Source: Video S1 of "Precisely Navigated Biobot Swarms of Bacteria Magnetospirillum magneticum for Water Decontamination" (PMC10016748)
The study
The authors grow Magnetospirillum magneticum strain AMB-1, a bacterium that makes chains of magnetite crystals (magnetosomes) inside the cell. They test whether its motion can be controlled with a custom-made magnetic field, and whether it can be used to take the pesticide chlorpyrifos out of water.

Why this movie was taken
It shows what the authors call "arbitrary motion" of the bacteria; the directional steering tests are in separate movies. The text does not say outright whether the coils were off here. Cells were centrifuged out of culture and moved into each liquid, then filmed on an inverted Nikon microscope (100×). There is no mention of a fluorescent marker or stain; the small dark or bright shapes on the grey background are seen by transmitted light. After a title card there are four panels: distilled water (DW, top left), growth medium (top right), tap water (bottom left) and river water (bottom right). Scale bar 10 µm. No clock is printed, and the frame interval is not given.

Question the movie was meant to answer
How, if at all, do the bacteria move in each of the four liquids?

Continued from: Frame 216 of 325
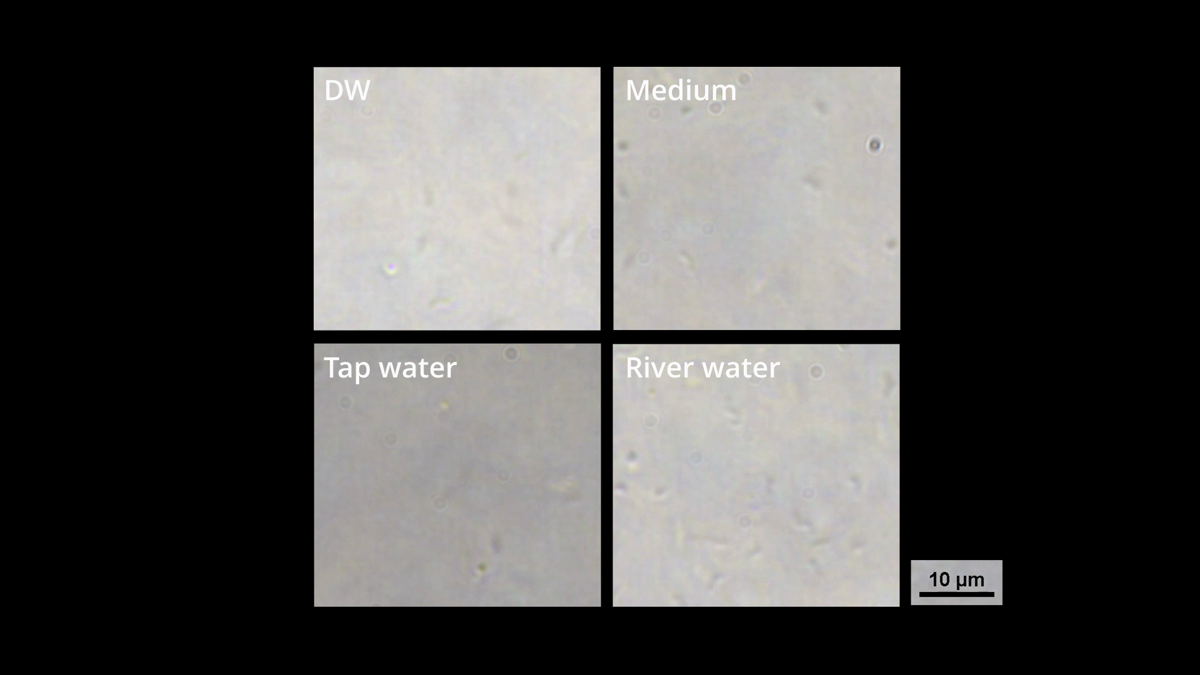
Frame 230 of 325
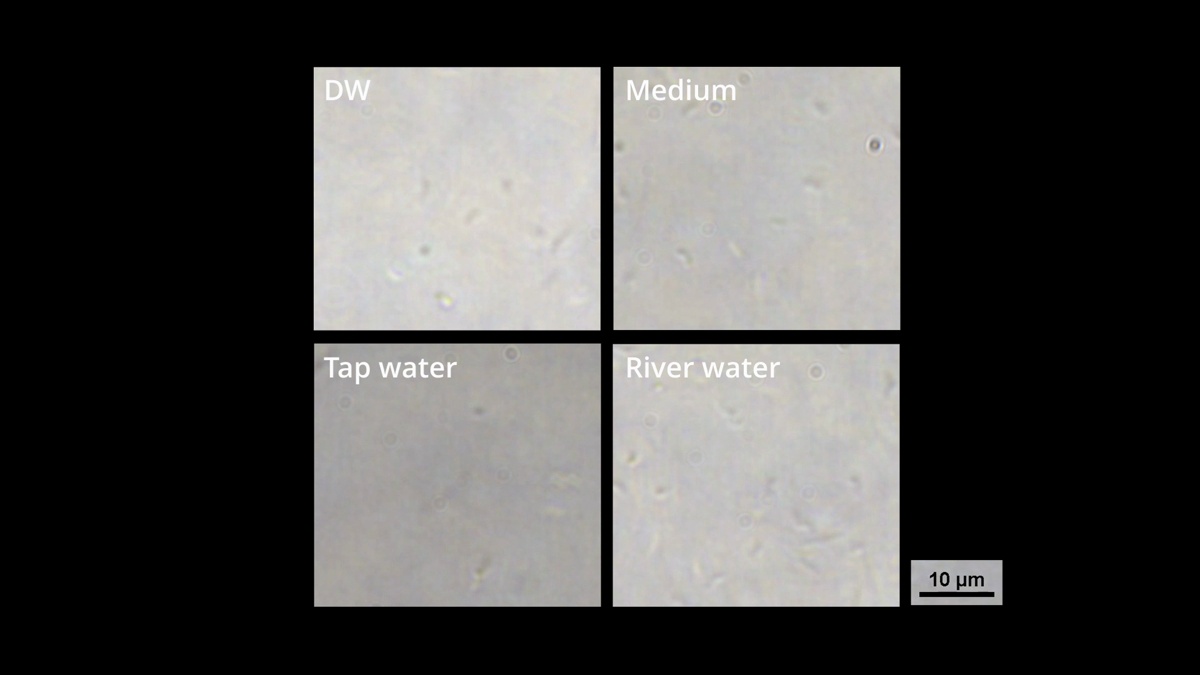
AMB-1 in medium makes sustained runs on crossing courses. An elongated cell enters the group and travels obliquely for about 13 µm, keeping its body roughly along its path, while a dark, flat cell moves about 15 µm nearly sideways. They pass a faint shape midway, which makes the first track less certain there. A curved neighbour only rocks from oblique to flat and back at one site, so flagellar thrust is the likely cause of the runs.

In distilled water, the tipped cell lengthens again while another shrinks from a flat curve to a bright spot and a third becomes a dark spot, all close to their original sites. Pivoting near one pole probably explains this, but thermal rotation near the glass could contribute. Around them, three cells run about 8–11 µm, one opposite to the other two.

In tap water, the small bright cell creeps 4–5 µm sideways and darkens as it shifts through focus, while the fixed pair shuffles by 2–3 µm, so only slow movement is added there. In river water, a faint cell climbs about 9 µm and another about 6 µm; the compact cell lengthens again in place. Elongated shapes overlap in one group, so individual runs within it are uncertain.

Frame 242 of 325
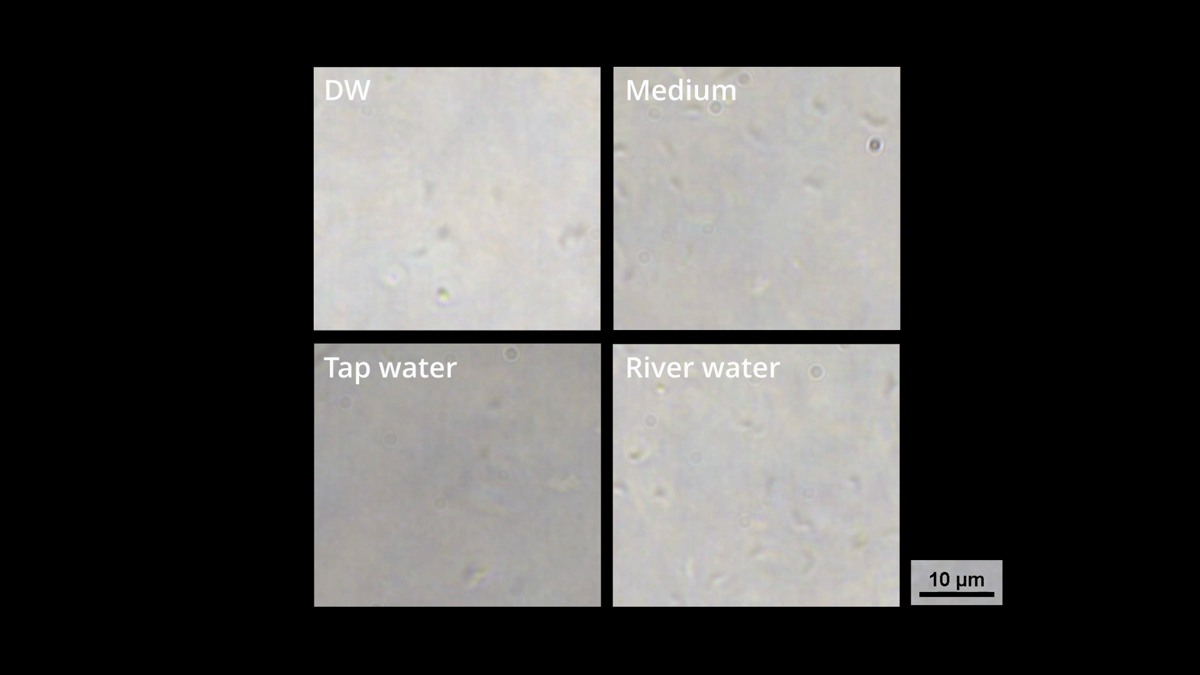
AMB-1 in medium is caught in the act of stopping. A dark cell swims in along its long axis for about 4–5 µm, halts within a few frames and then holds both site and tilt. It has probably stuck to the glass, which would explain how swimmers become the fixed cells seen beside them; a sudden motor stop alone should leave it jiggling.

Others in medium keep swimming in three dimensions. A bright cell travels about 6 µm, then shortens to a spot inside spreading rings and fades, so it has probably pitched end-on and left the focal plane. One dark cell runs about 15 µm on a similar heading, while another enters and crosses about 8 µm in a different direction, which makes flow or a strong field unlikely.

In tap water, a dark cell advances obliquely for about 10 µm past cells that creep or rotate. In river water, two elongated cells move about 7–9 µm, nearly at right angles to each other, while others pivot in place. In distilled water, the tipped cell becomes compact again near its old site, and a rod swims about 5 µm up to a neighbour that has itself turned end-on.

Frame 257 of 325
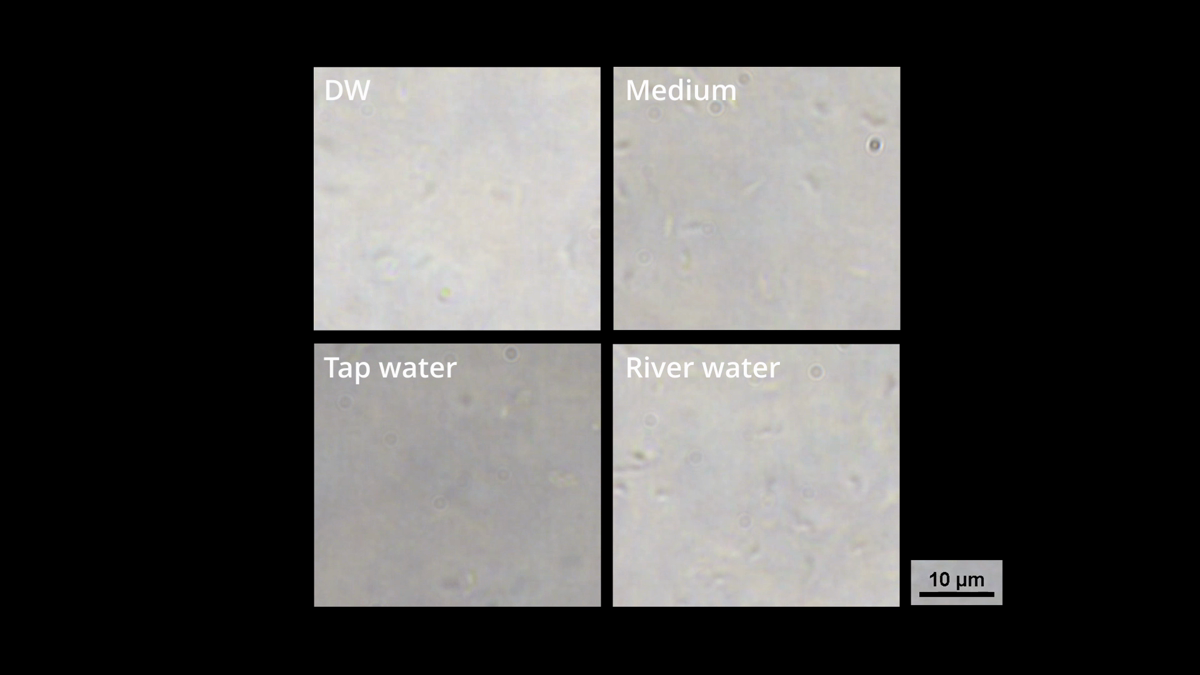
AMB-1 in medium again steers along a curve. A dark cell that comes into focus among stationary neighbours travels about 14 µm, first obliquely and then almost sideways. Its body swings round with the path, as expected for a cell pushed lengthwise by rotating polar flagella. Hydrodynamic drag near the glass or rotational diffusion could bend the path. Meanwhile, a bright cell runs obliquely about 5 µm along its own axis in another direction, which weakens any flow or field explanation. The cell that stopped earlier holds its place, and the flat neighbour only tilts.

In tap water, a dark cell enters and runs about 12 µm, its path bending gently from steep to flatter, so propulsion there is plain. In distilled water, a rod swims past the end-on dark cell and continues for about 11 µm, while that cell tips back into a rod beside a neighbour. The bright tipped cell stays compact at its site and fades from focus, and a second cell nearby, now also compact, alternates at its own site.

In river water, a cell advances about 7 µm while most hold position, and a flat one appears beside a fixed cell, by swimming or refocusing.

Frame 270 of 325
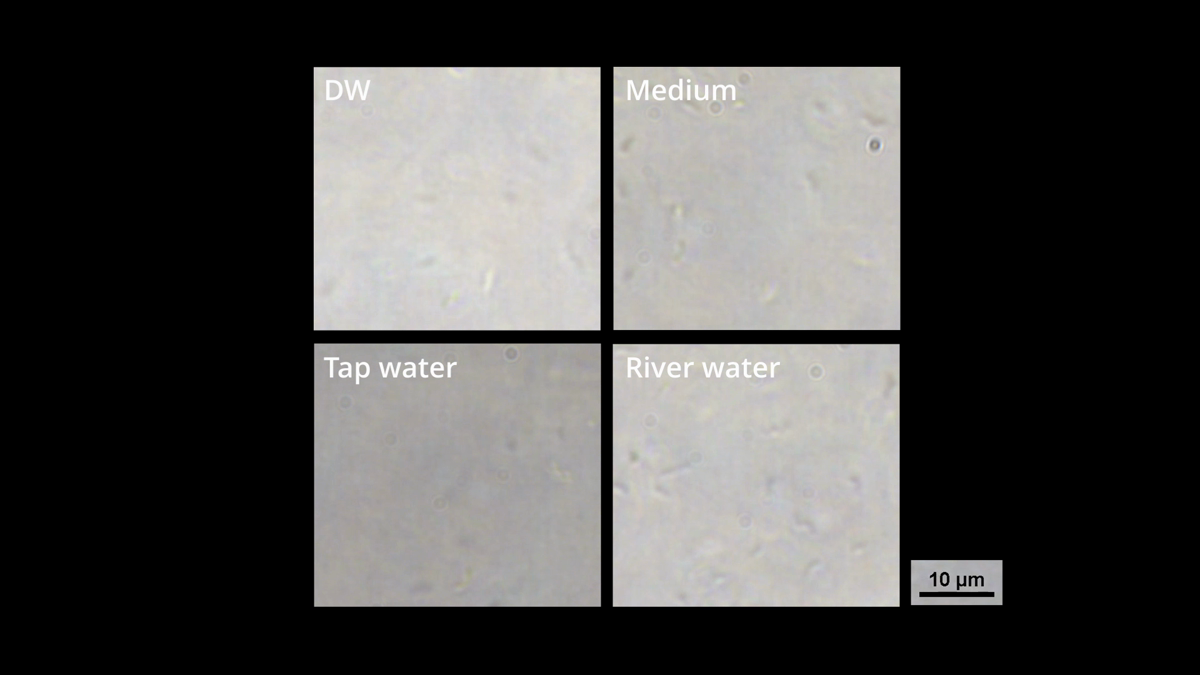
AMB-1 in tap water is at its busiest: one dark cell runs about 13 µm almost straight, a second continues about 11 µm across it, and a third covers about 9 µm in nearly the opposite direction to the second. A slower cell drifts or swims about 6 µm. Only flagellar thrust easily explains such crossing courses.

In river water, the flat cell that had just appeared advances lengthwise by about 6–7 µm through a cluster of cells that hold their places, and its heading turns slightly. This favours swimming over refocusing, the choice left open last time.

In distilled water, three dark cells run 6–11 µm on different headings, and a bright, elongated cell comes into view and moves about 7 µm along its long axis. Beside its path, the second tipping cell lengthens close to its old site, still consistent with loose attachment near one pole; the bright one described earlier remains out of focus.

In medium, the curving cell runs on for about 6 µm and leaves view. Cells in one small group change tilt and brightness, but their identities are too uncertain to assign runs, and the flat neighbour mainly rocks. No reversal is visible in this stretch.

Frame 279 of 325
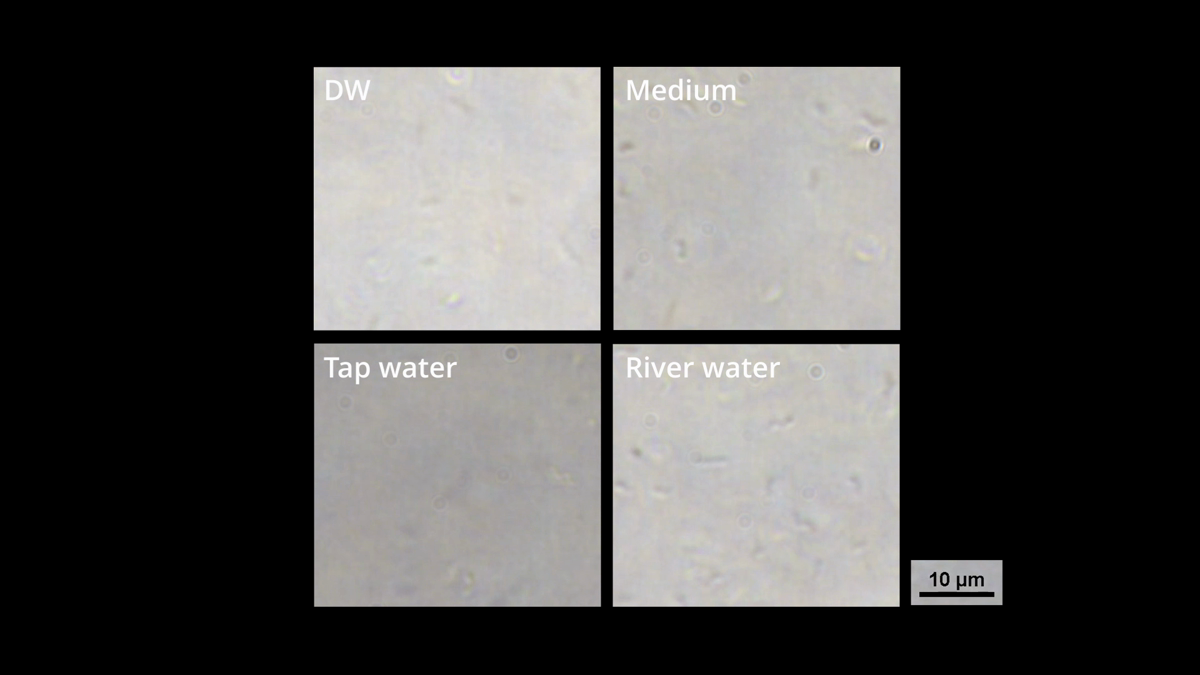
AMB-1 in river water keeps up its run, so the flagellar motors are probably still driving steady thrust. The elongated cell that had passed between fixed neighbours advances another 4–5 µm at a fairly even pace, with its body within about 15° of its path throughout. This sustained, lengthwise travel supports swimming over refocusing. The dark, compact cell behind it only rocks at its site, as expected if one pole is held.

In distilled water, a dark cell extends its run by about 11 µm along its own axis, and the bright cell continues about 5 µm but fades, probably because it is swimming out of the focal plane. The second tipping cell shortens to a bright spot in place again.

In tap water, the straight runner goes on for about 11 µm, bending slightly as it leaves, while fixed cells tilt and others fade.

In medium, the flat neighbour becomes a compact spot with rings without leaving, so it too has probably tipped on end. A second bright cell blurs and disappears after a shift of about 3 µm, while a faint elongated cell enters late and moves too little to judge.

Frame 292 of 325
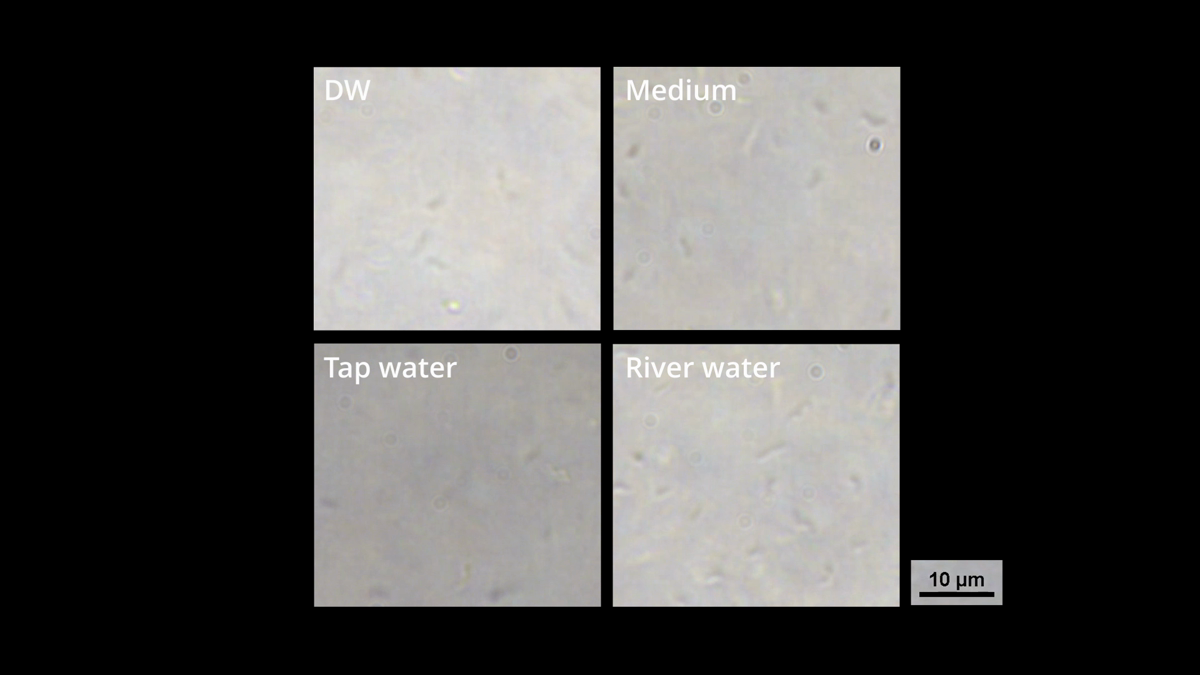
AMB-1 in medium makes one of its longest straight runs. The faint, elongated cell that had just entered, too briefly to judge before, appears to cross obliquely for roughly 25 µm, with its body along its path. It passes close to a fixed rod midway, so the two halves are joined by inference, but they share a heading and pace. Rotating polar flagella would give such steady, lengthwise thrust.

Tap water shows three runs. Two cells climb obliquely for about 16 and 8 µm from near the fixed pair, and a third runs about 11 µm to the opposite side, so a common flow is unlikely.

In river water, the tracked cell advances another 7–8 µm with its body close to its path. It covers about a third as much ground per frame as the medium runner, perhaps from drag near the glass or slower motors, though the panels may not share a frame rate. Another cell moves about 5 µm, while the dark, compact cell flips between spot and rod at one site, fitting a tethered cell pivoting.

In distilled water, four cells run about 5–8 µm, and the second tipping cell is again a bright spot.

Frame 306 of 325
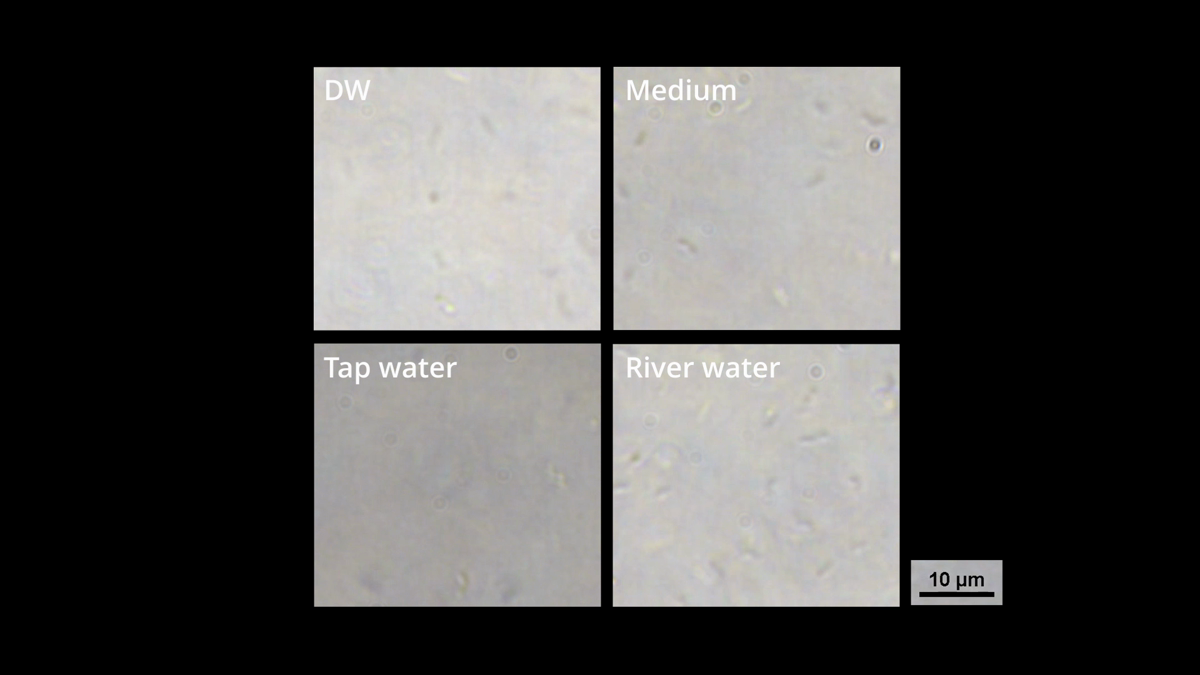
AMB-1 propels itself strongly in tap water: two cells continue climbing for about 13 and 8 µm, while another descends about 11 µm and a further cell picks up the same course for about 9 µm, probably the same swimmer. Opposed, sustained headings point to flagellar thrust.

In river water, the elongated runner, followed without a break, advances about 6 µm with its body near its path, and a second cell crosses its course for about 10 µm. Nearby cells hold their sites, and the dark, compact one lengthens again in place.

In medium, a cell pivots smoothly from steep, through a curved shape, to shallow without travelling. Its changing outline probably comes from a short helical body rolling and turning in depth rather than from the wall bending. A weakly held pole could restrain it, with either its motor or thermal motion turning it. The fast runner leaves view, and a bright cell moves along the margin for about 8 µm.

In distilled water, two cells run about 9–12 µm on different headings. An oblique cell shortens to a dark spot, probably by tipping on end, and the second tipping cell lengthens again.

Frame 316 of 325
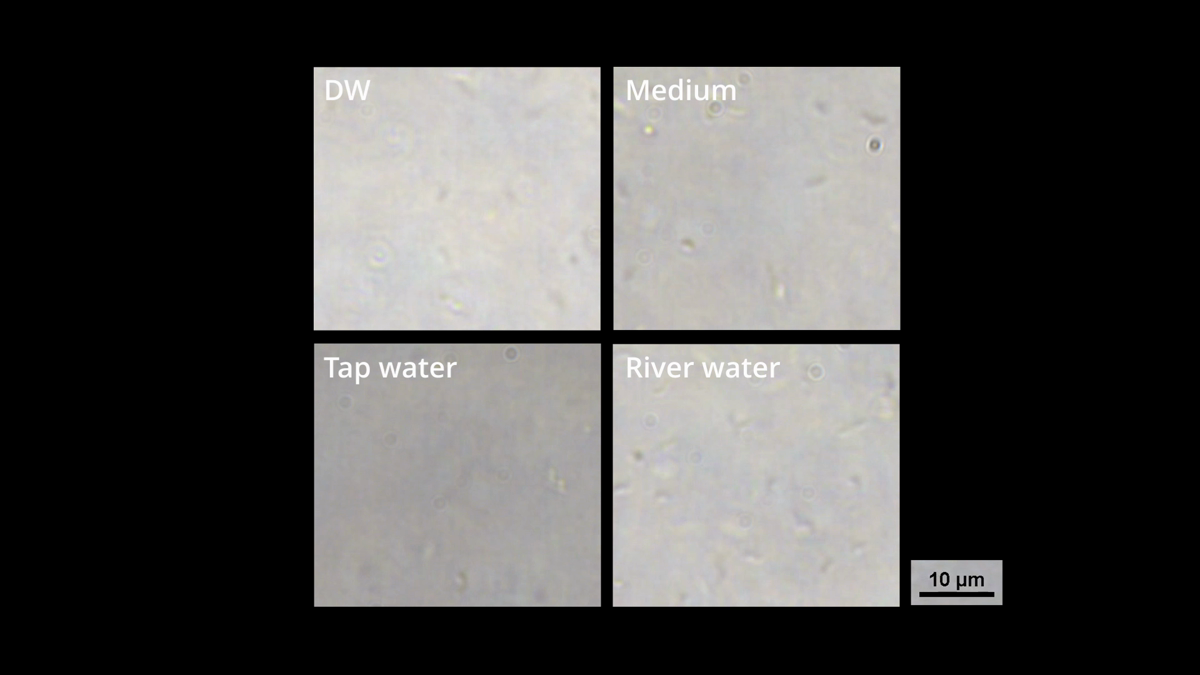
AMB-1 in distilled water makes a new run: a compact bright cell comes into focus among stationary neighbours and travels steadily for about 6 µm, then slows and fades. Its short outline suggests a body tilted in depth, so it is probably swimming obliquely through the focal plane; part of its thrust would then be hidden, and the apparent slowing need not mean a failing motor. The nearby dark spot lengthens into an oblique rod at its site, consistent with the on-end tipping suggested earlier.

In river water, the runner advances another 5 µm or so with little change of heading, and two others move about 6 µm on different courses. In tap water, the descending cell runs on for about 9 µm past fixed neighbours, extending one of the longer paths in that liquid, while a dark cell shifts about 4 µm sideways.

In medium, the pivoting cell becomes compact without leaving, and an oblique cell turns into a bright spot within about 1.5 µm. Late on, a dark, elongated cell enters and slides lengthwise close past that spot, so a free swimmer appears among the restrained cells.

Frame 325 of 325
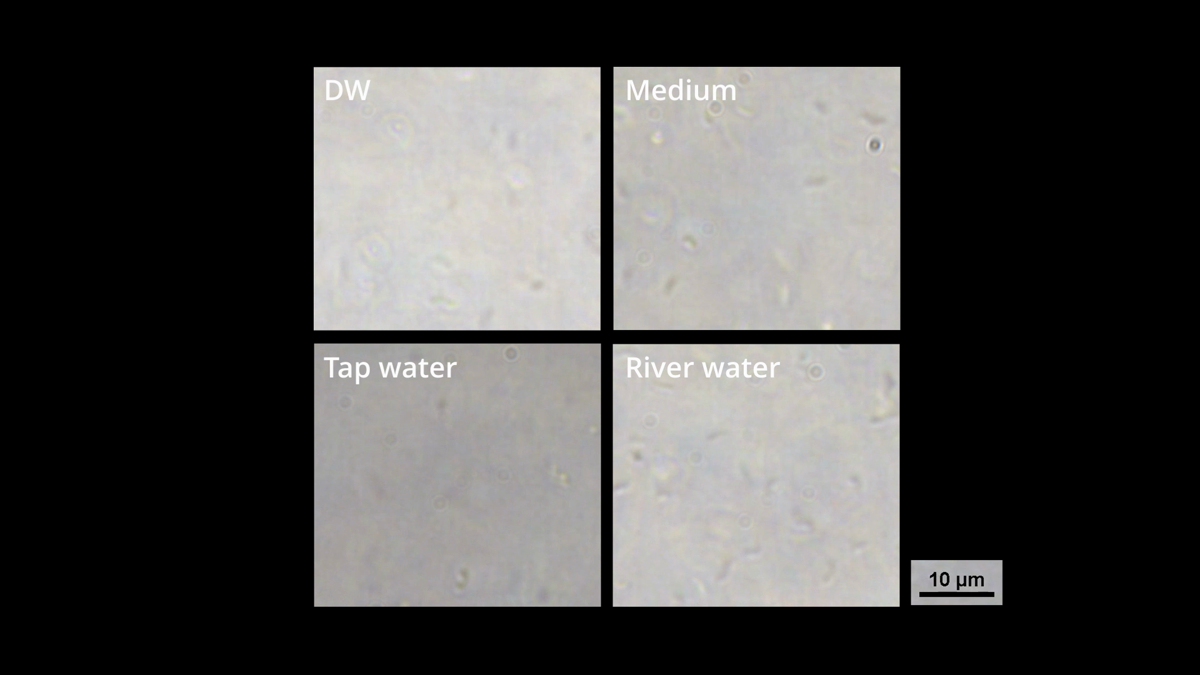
AMB-1 ends the movie in the same mixed state, with swimmers moving among cells that mostly turn in place. In medium, the elongated cell that had slipped past the bright spot runs a further 14 µm or more with its body along a gently curving path. In distilled water, a dark cell travels about 3 µm, swings from steep to flat, then becomes compact as another reaches it, and stays for the last few frames. It may have tipped on end or caught at one pole; a failing motor cannot be excluded. Others there run 5–8 µm.

In river water, the long-lived runner adds about 4 µm, completing more than 30 µm of nearly straight travel, while the compact cell keeps its site. In tap water, a dark cell moves about 5 µm; no long run falls in these last frames.

Across the movie, AMB-1 propels itself in all four liquids, and tap water gives some of the longest, cleanest runs. The varied headings give no sign of strong steering, and adhesion probably limits many cells. Relative speeds and survival cannot be judged without frame intervals or viability measurements.

